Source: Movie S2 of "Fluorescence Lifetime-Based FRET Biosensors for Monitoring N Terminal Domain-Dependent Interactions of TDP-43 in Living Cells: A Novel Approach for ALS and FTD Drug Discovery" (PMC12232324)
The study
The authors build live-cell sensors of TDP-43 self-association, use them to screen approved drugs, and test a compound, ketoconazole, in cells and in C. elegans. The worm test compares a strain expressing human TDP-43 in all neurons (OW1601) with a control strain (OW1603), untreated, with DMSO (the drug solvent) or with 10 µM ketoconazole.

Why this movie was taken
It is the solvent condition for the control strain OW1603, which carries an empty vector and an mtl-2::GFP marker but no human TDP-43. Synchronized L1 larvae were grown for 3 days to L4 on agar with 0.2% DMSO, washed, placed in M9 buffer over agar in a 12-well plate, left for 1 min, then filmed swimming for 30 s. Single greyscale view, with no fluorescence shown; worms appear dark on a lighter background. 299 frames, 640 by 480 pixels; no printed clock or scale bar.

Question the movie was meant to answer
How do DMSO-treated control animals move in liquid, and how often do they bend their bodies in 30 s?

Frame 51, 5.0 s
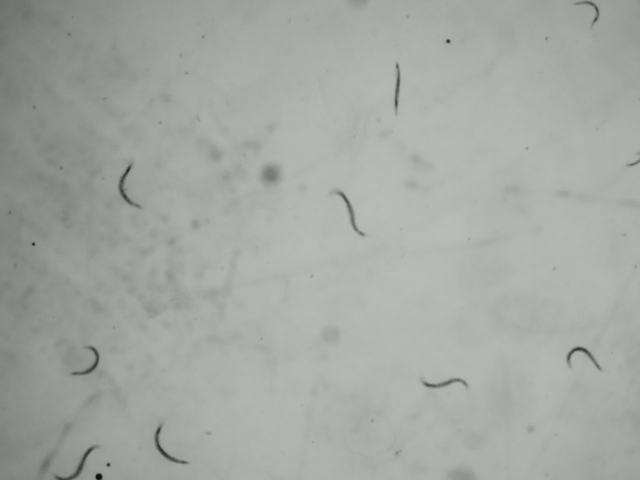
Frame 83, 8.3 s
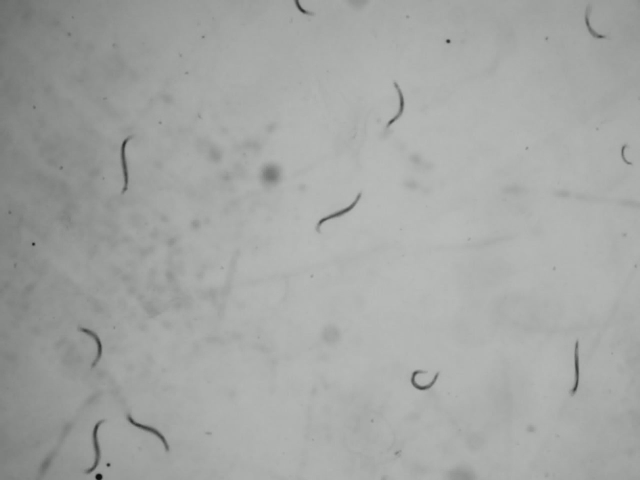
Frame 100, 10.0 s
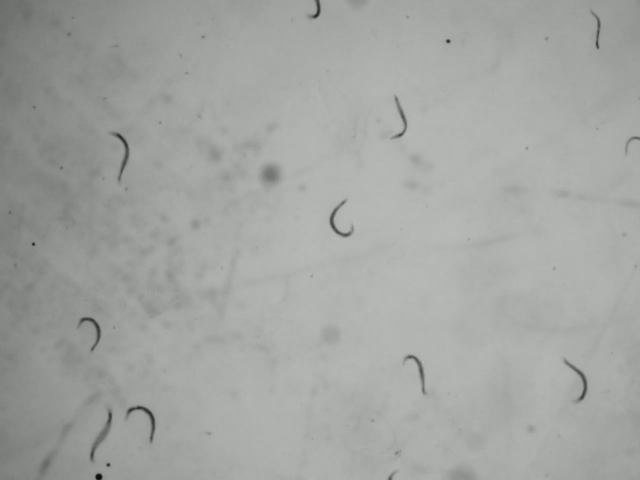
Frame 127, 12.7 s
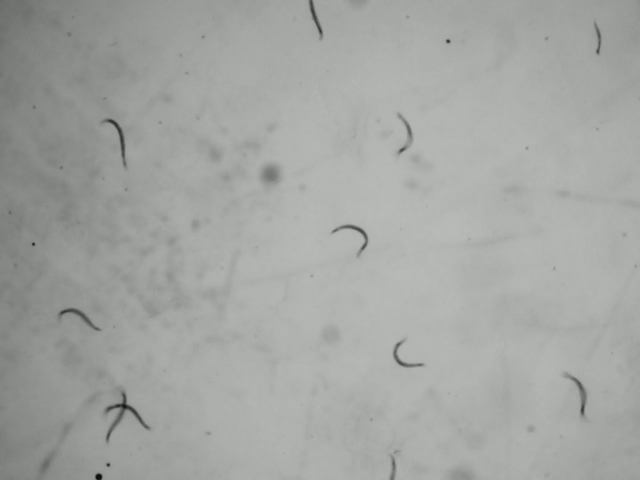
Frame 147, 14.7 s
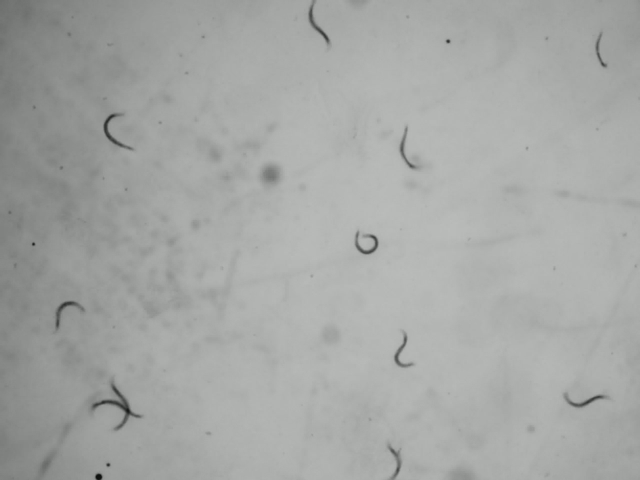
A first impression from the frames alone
The favoured bending side flips, and the body axis slowly swings the same way: a weave that fits active steering. Seen: the worm's deep bends favour one side around 5-6 s, the other around 10-12.8 s, the first again from about 13.7 to 21.3 s, and the second from about 24.8 to 29 s. After each spell the resting axis has tilted the way the leading upper end was bending. It leans one way at 7.7 s, back by 10.3-12.0 s, the first way again at 21.9-23.1 s, and back at 28.2-30.0 s. It keeps climbing steadily, including from 15 to 23 s when counter-bends are almost absent. Established: C. elegans can steer gradually by biasing head bending toward one side. Inference: this favours steering over body roll, which the notes left open. A fixed roll would flatten both half-strokes equally and would not predict matching axis rotation. The slow flips may reflect a steering drive added to the roughly 1 Hz swim rhythm.

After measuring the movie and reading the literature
Swimming worm switches bending side, sometimes seen edge-on
A swimming worm's deep bends switch sides and its body axis swings with them, but because the worm is seen edge-on near two of its four side switches, a flat movie cannot tell a steering command from rolling over.

A nematode swims by bending toward its back and its belly in turn. Lying on its side it shows both strokes to a camera above. If it rolls a quarter turn the strokes point at the camera and the worm looks short and straight; after a half turn, belly bends appear on the opposite image side. A switch of favoured side can therefore come from a changed command or from a roll.

The side switches are real. I traced this worm in 299 of 299 frames. Bends are even for 3 s, then favour right, left, right from about 14 s, and left from about 23 s; the averaged bias changes sign four times. The body axis swings between 116 and 74 degrees and its turning rate follows the bias (r=0.79, about four spells). But bias does not lead the turning, a strong bias at 15-17 s hardly turns the axis, and the path follows weakly. Side switches are ordinary: 9 of 10 tracks here, 13 of 14 in the untreated controls.

Does this favour steering over rolling? The reader's argument was that rolling would not predict matching axis rotation. A lopsided bend should turn the axis toward its deep side whatever made it lopsided (inference), so that argument does not separate them. And the worm does leave the image plane: frames 68-71 and 221-224 show a straight body 0.68-0.69 of normal length with a dark blunt head, just before the two right-to-left switches, while the beat keeps time. The weak counter-bends of 16-22 s also come with a darker head.

Rolling does not win either. Two of four switches have no strong edge-on pose, and a strong pose at frame 280 brought no switch. Against shifted timings, switches lie within 2 s of such poses no more than chance: 2 of 4 here (1.9 expected) and 19 of 89 in 27 other control tracks (19.5 expected). The detector also catches coils, so this test is weak, but it gives no support. My phase test jumps at three poses and not at 13.4 s, yet also throws false jumps elsewhere.

So the pattern is confirmed and the cause is open. I put about 65% on rolling having contributed to those two switches and 30% on its explaining most of them. Steering is neither shown nor excluded.

The paper reports bend counts only. Rotation of the bending plane in swimming worms is published, with a ratio of 8.5, as are flips after left-right bends. A side view or a visible vulva would decide.

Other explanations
1. Steering by a slow signed drive, no roll (the reader). For: bias tracks axis turning; 2 of 4 switches have no strong edge-on pose; switches do not cluster with such poses. Against: edge-on poses exist, so the bending plane does leave the image; bias does not lead turning; path follows poorly. Axis turning itself does not discriminate. About 30% as sole cause; not excluded.

2. 'Conducting': left-right head bends followed by a flip (PMC12593005). For: dark head, shortened body. Against: the body-wide shortening to 0.68 looks larger than a head-only bend; vulva unseen. About 25%, within the mixture.

3. Lasting dorsal-or-ventral bias shown on alternate sides by half-rolls. If flips are placed at 6.9, 11.0 and 22.3 s, bias is on one presumed body side 82% of the time after 3 s against 56% in image coordinates. The flip times were picked after looking, one pose is weak and frame 280 was left out. About 10%.

4. Fluctuating lopsidedness with neither directed steering nor rolling. For: side changes are common in control tracks. Not excluded; about 30%, overlaps rival 1.

5. Segmentation artefact or contact: raw crops and overlaid midlines agree and the worm is isolated. Under 2%.

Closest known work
PMC6040744 (opened, passages), nearest: 3D light-field imaging of a wild-type worm swimming in M9; its plane of oscillation rotates, with ratio k = 8.5 +/- 0.3. Same: slow rotation of the bending plane in swimming. Differs: measured depth; side switches and heading not scored in passages read.

PMC12593005 (opened): about 30% of wild-type adults intersperse left-right bends and appear to flip after each (15/15 by vulva). Same: out-of-plane bend over agar. Differs: adults, flips scored directly, no heading. It cites Bilbao et al. 2018 on roll maneuvers, which my search did not find.

PMC6010301 (opened, passages): SMDD neurons and TRP channels in head steering; defects cause ventral circling. General support for steering only.

PMC8439010 (opened, passages): swimming worms orient to gravity; no side-switch result in passages read.

Left as new: only the description of side spells with axis swings in this worm.

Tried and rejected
My first conclusion, that rolling explains most switches (85%), was withdrawn: edge-on poses and switches coincide no more than chance (2 of 4; 19 of 89). That test uses an automatic detector that also catches coils and merges, so it is conservative about rolls but cannot be counted for them. Single-roll model with fixed bias: amplitude against |bias| r=-0.02, not supported; amplitude against minimum length r=0.55. Phase-jump scan not specific. Bias predicting later path direction: weak. TDP-43 tracks not interpreted because head calls are unreliable.

